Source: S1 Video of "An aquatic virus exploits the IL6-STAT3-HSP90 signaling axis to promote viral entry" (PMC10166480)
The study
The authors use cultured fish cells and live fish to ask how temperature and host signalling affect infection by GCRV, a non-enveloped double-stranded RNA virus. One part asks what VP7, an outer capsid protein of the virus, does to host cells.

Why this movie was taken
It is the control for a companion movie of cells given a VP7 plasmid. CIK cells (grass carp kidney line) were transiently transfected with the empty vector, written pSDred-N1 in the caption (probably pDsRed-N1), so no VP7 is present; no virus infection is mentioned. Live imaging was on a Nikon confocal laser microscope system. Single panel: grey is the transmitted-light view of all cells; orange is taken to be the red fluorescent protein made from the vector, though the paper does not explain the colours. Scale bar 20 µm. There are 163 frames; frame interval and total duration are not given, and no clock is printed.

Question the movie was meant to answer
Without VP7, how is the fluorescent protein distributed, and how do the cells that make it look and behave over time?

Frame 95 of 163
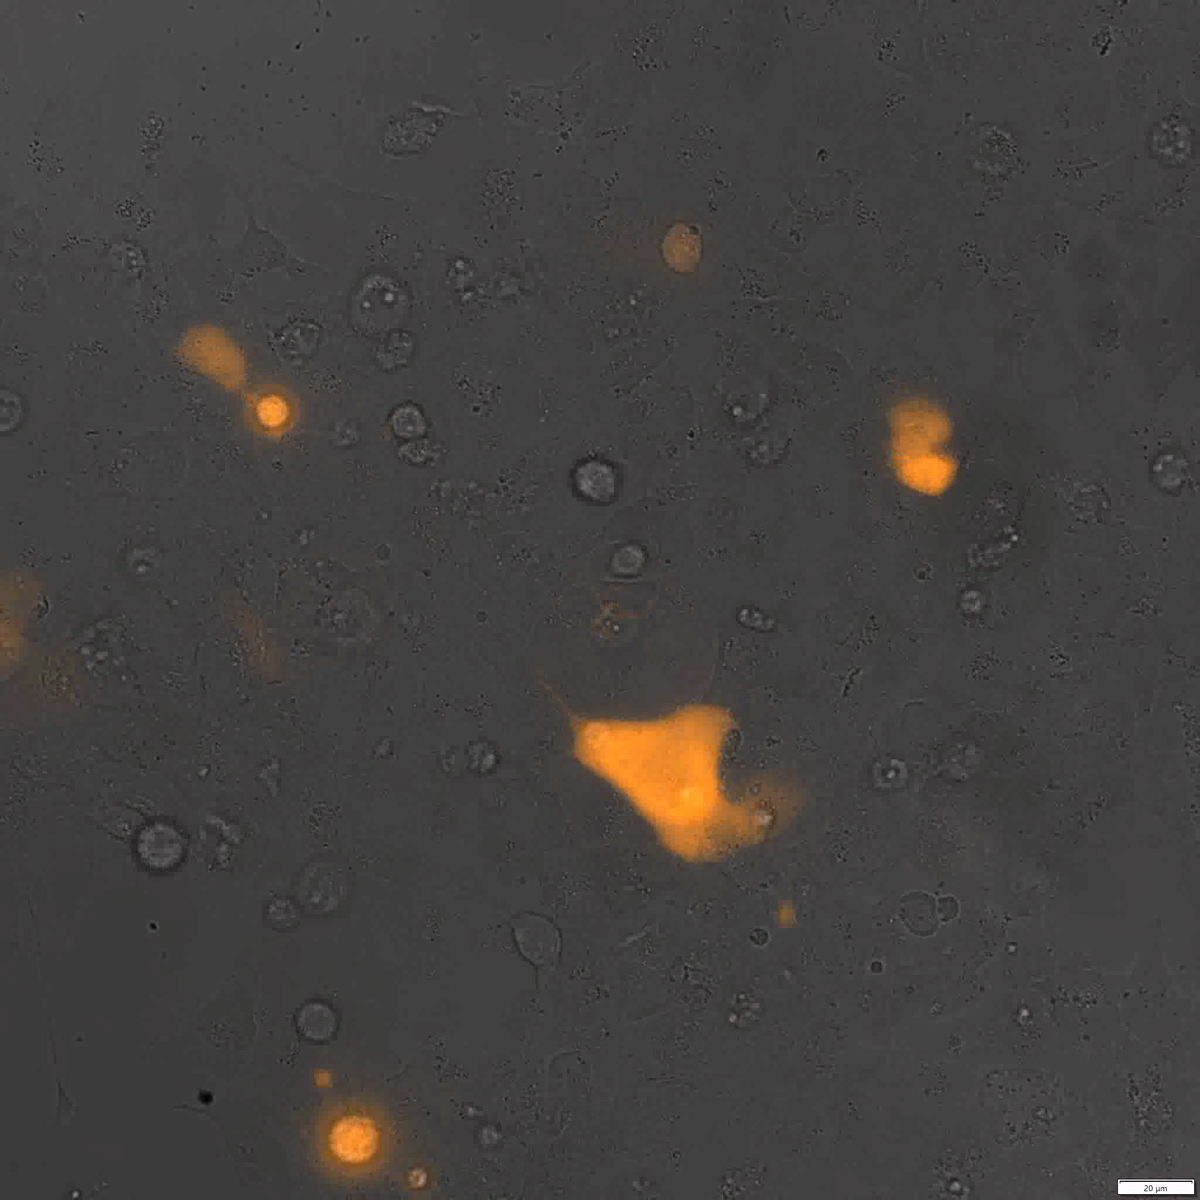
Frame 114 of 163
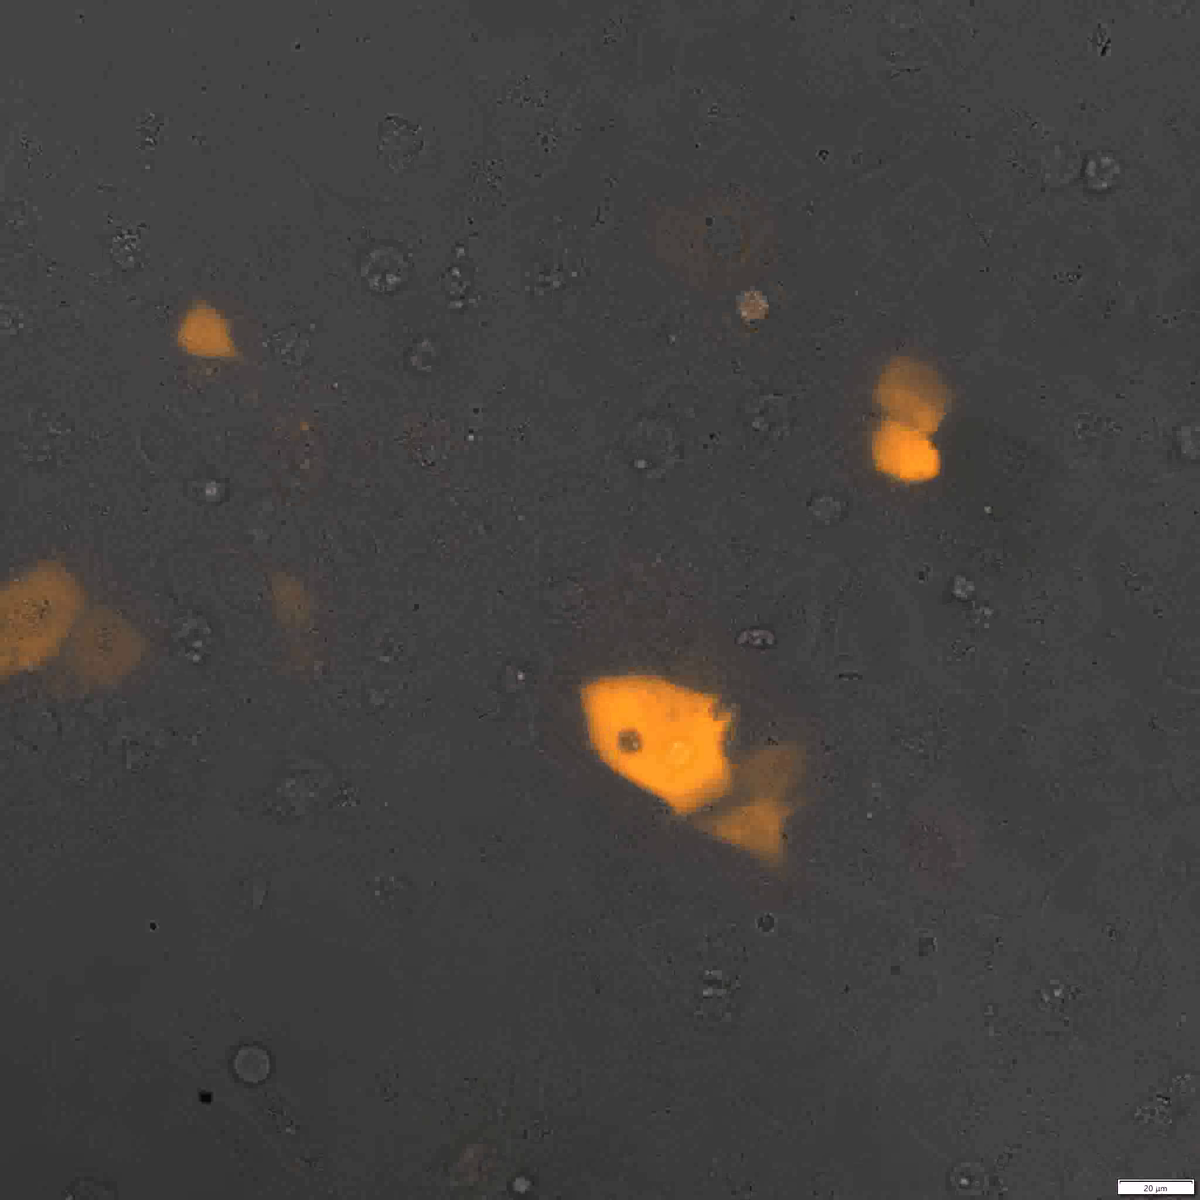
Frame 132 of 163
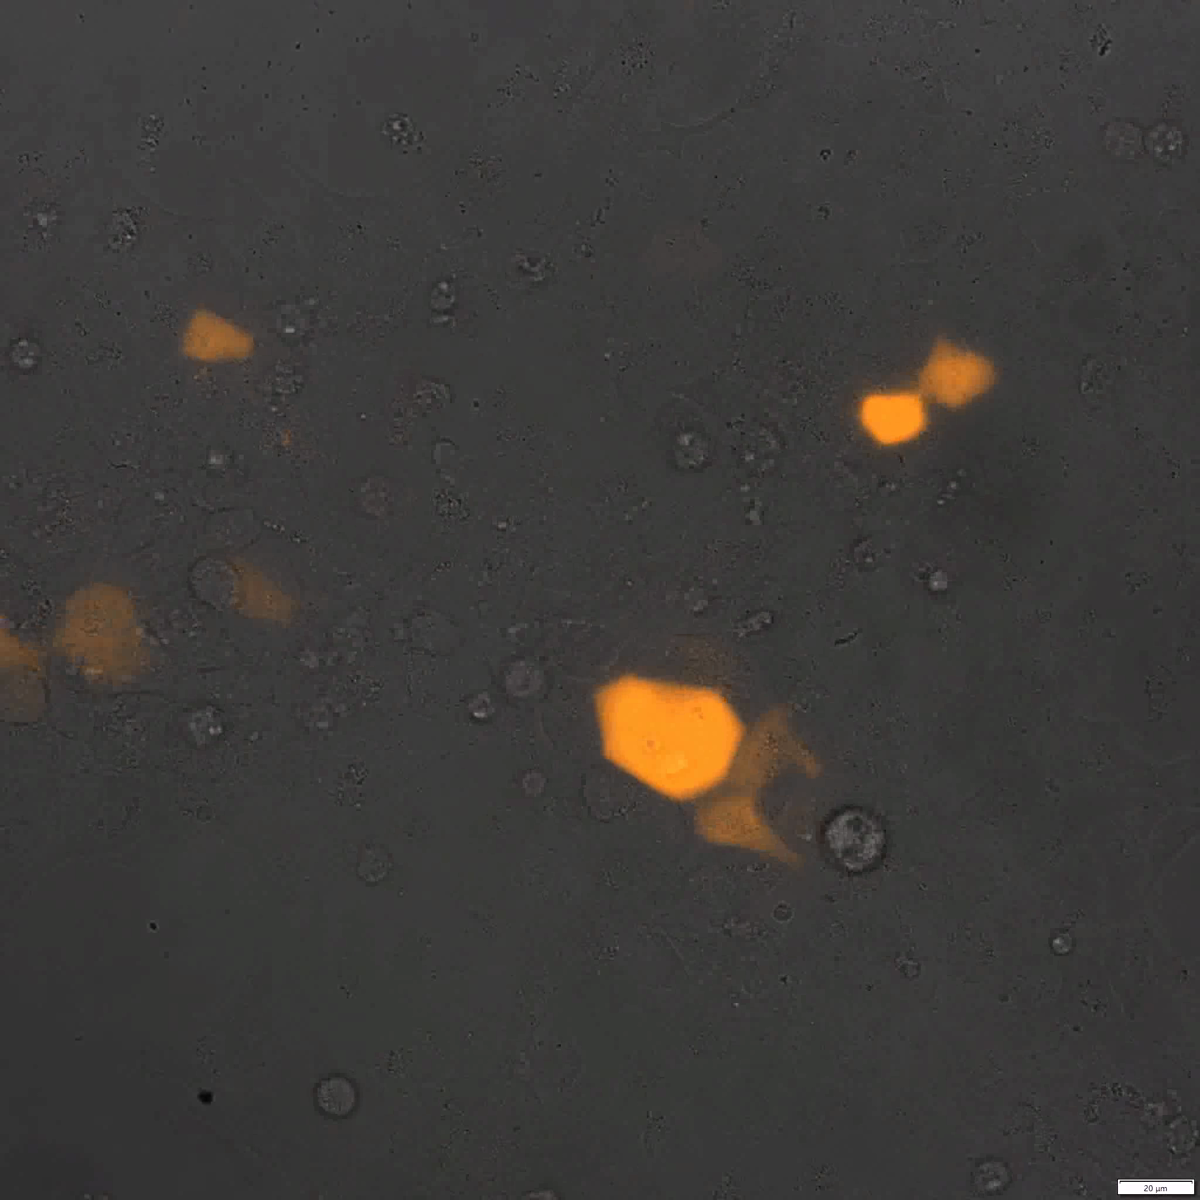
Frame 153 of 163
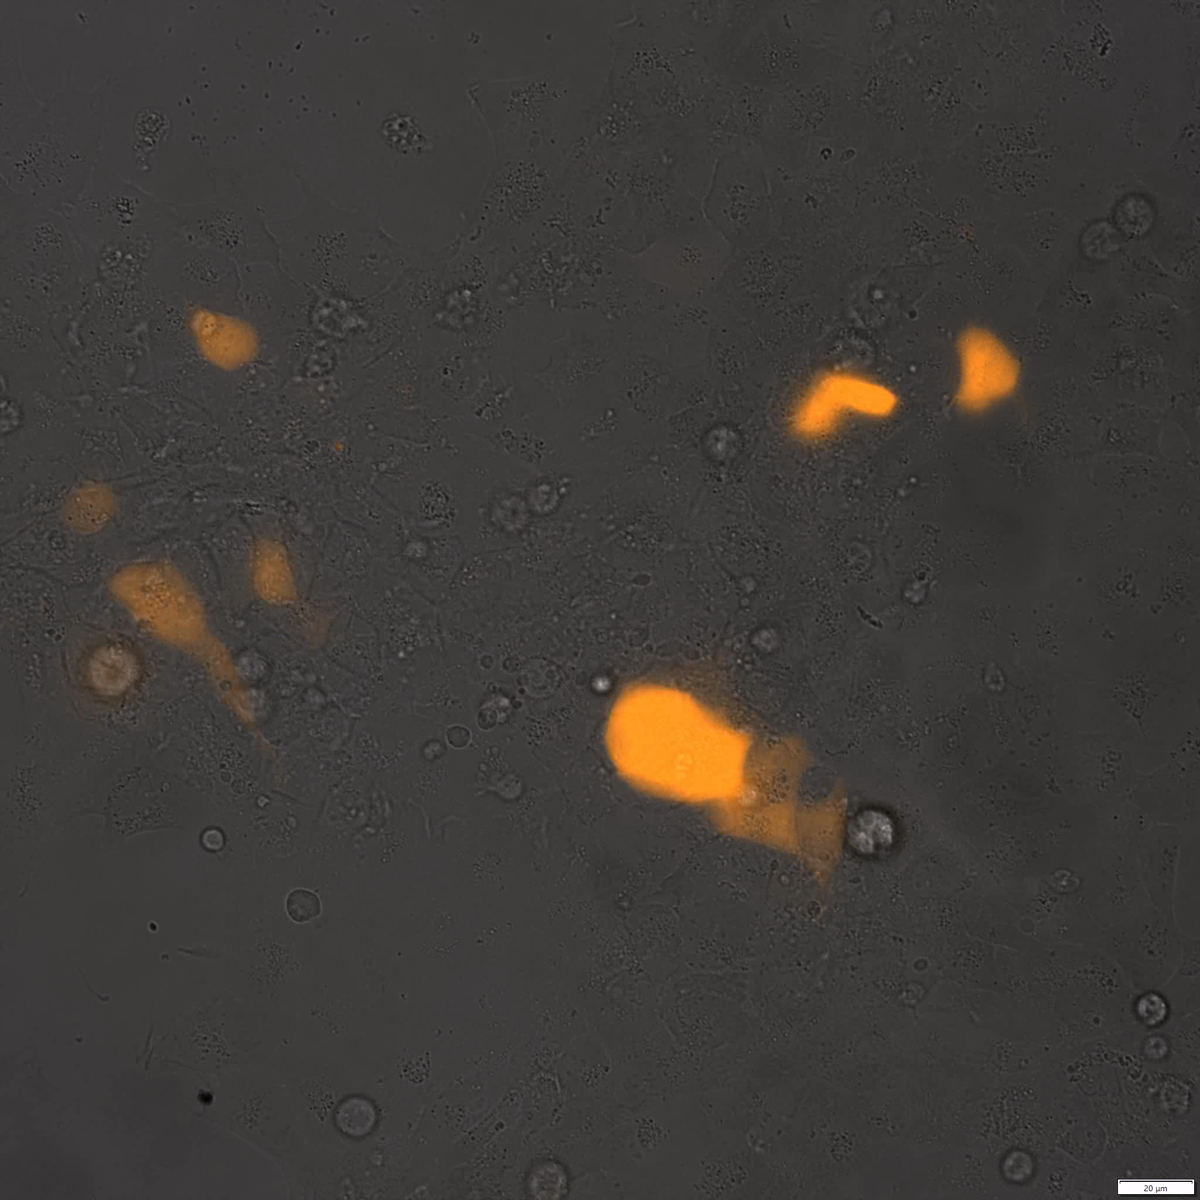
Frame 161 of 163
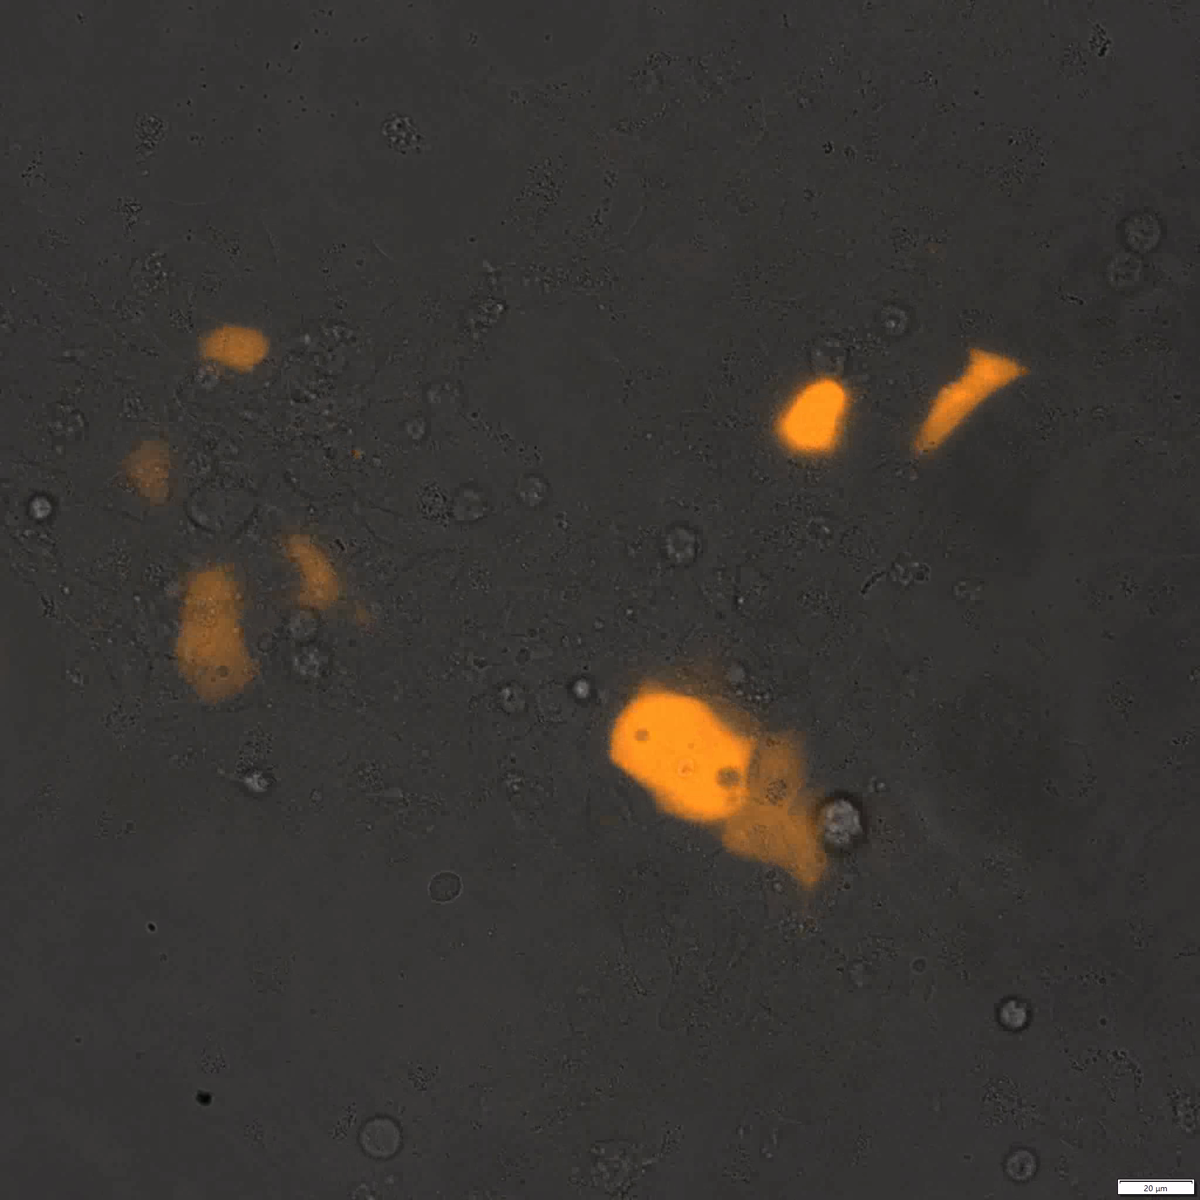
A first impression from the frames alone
Round bodies on the bright cell are followed by DsRed-free cavities with different fates. Seen: at least two round bodies lie on this cell at frames 79 to 98. By frame 107 one site is a DsRed-free disc, while the other stays a paler disc, still visible near frame 144. The void shrinks by frame 121, and a small ring with a bright core is visible near that region at frames 135 to 153. New voids follow late: one at the border with the faint neighbours is present by frame 158. Another, at the opposite margin, is clear at frame 161, after a small body lay on that margin at frame 158; a body is again outside the cell at 161. Known: epithelial cells can engulf dying neighbours, and internalised material is compacted in phagosomes. Inference: repeated uptake and processing of debris by a non-professional phagocyte is plausible. The late small void, left while a body is still outside, fits a macropinosome or a partial (nibbling) uptake better than whole-body engulfment. Vacuolation from expression stress would look similar. Display saturation hides any graded refilling.

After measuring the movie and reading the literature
Fish kidney cell appears to swallow debris
In one glowing fish kidney cell of a control movie, two of two round bodies followed on it were replaced, within one or two frames of each other, by a dark hole of similar size at nearly the same spot, and the first hole then shrank, which looks like debris being swallowed, though no test of depth, membrane or digestion exists.

What is missing comes first: no z-stack, membrane label, lysosome label or unclipped data exists for this movie, so engulfment is inferred. The evidence is one cell, with two of two followed bodies ending in a large cavity.

The movie was a vector control, used in the paper to show evenly spread DsRed. Two round bodies come to the brightest cell around frames 74-80. On the cell they look like pale discs and do not dim the DsRed. At frame 106 the left disc is replaced by a dark disc: contrast goes from about zero to -0.64 in one frame, about 3 pixels away. The cavity is 6.4-7.1 µm wide, narrows to 3.3 µm by frame 124, and leaves a ring with a core. It moves from the cell's periphery to near its centre.

The first reader gave the second disc another fate. Tracking suggests that it wanders, bulges over the margin at frames 148-153, and at frame 157 becomes the late border void. So the two bodies probably share one fate after unequal delays.

Several results weaken this. The automatic finder misses body 1 at frames 92-105 and body 2 at frames 106-111. Body 2 jumps about 28 pixels at frames 147-148, and its contrast is noisy at the margin. Void 1 refills unevenly. Other contacts gave no large void. Clipped display may make a slow event look sudden.

Focus is not the cause: each time one disc changes, the other does not. None of 138 sites elsewhere in the cell fell below -0.16. An unrelated vacuole would have to open twice where a body lay. A body lying beneath the cell remains possible, though void 1 closes around a core.

The third, smaller void forms where a small body had been, moves inward and shrinks while a bright body is still outside. The body's measured size does not show that a piece was lost, so fluid uptake, nibbling and a second body remain open.

Engulfment of dead cells by ordinary epithelial cells is well known; the nearest paper opened shows it in human lines, including kidney cells, and zebrafish epithelium does it too. What is left is a time-lapse candidate in a carp kidney line with long, unequal carrying. Fig 5K shows this cell only up to about frame 100, before any cavity; S5E shows none. The VP7 movie cannot test it.

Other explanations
Vacuole unrelated to the bodies (about 12%). For: very bright, probably stressed cell; body 1 link is weak; bodies lie on this cell nearly all the time, so timing tells nothing. Against: position and size match twice; chance of landing within 3 px of either disc at f106 about 0.5%, within 9 px of body 2 or ring 1 at f157 about 5% (rough areas; positions were seeded by eye). 

Body beneath or denting the cell (about 12%). For: no depth data. Against: void 1 closes inside the outline around a core and nears the cell centre. 

Already-internal phagosome that swells or comes into view late (about 5%). For: disc 1 is inside the outline at f92-105. Against: body 2 bulges past the margin at f148-153. 

Focus or compression (under 2%): the other disc in the same frame does not change, and voids persist. 

Nucleus or nucleolus: the dim oval nucleus at f74-92 is larger and elsewhere. 

Entosis by a live cell: bodies are smaller than rounded cells in the field; not excluded.

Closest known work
Nearest: PMC7864402 (opened): human epithelial lines including HEK293 kidney cells engulf heat-killed cells within hours, with stages from attachment to enclosure. Same process; differs in species, fixed end-points and added dead cells. Left as new: a time-lapse candidate in a grass carp kidney line, with two unequal carrying periods. 
PMC3312890 (opened): cultured astrocytes gather and engulf corpses in time-lapse; the authors could not tell from time-lapse whether all were inside, the same limit as here. 
PMC11578469 (opened): zebrafish epithelial stem cells engulf apoptotic fragments (mean 2.41 µm) in vivo. 
PMC13522565 (opened): zebrafish embryonic epithelium clears apoptotic cells by cups and arms; uptake of synthetic targets is rapid. 
PMC3485219 (opened): slow maturation of apoptotic-like phagosomes in smooth-muscle cells. 
Abstracts only: PMC7822940, PMC4922577, PMC5712531, PMC12462119. 
One CIK-specific search returned nothing on engulfment by CIK cells; this is a short search, not proof of absence.

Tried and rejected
Focus and compression: rejected using the other disc as a same-frame control. Duplicate or jump frames: f46-47 nearly alike, f155 change fairly high (6.1), no jump at f106. Void scan of both movies: other S1 hits look mainly like notches or edges and were not each tracked; S2 is unusable. Automatic linking supports body 2 in most frames to f141, where the printout ends, but fails for body 1 at f92-105. A contact-to-void rate could not be made; contacts without a large void include debris at the upper edge at f106-110, a granular body at the right margin at f93-95, and a large round cell beside the faint neighbours at f132-163. A speck at the upper right at f100-147 (contrast about 0.07) is too faint to claim.

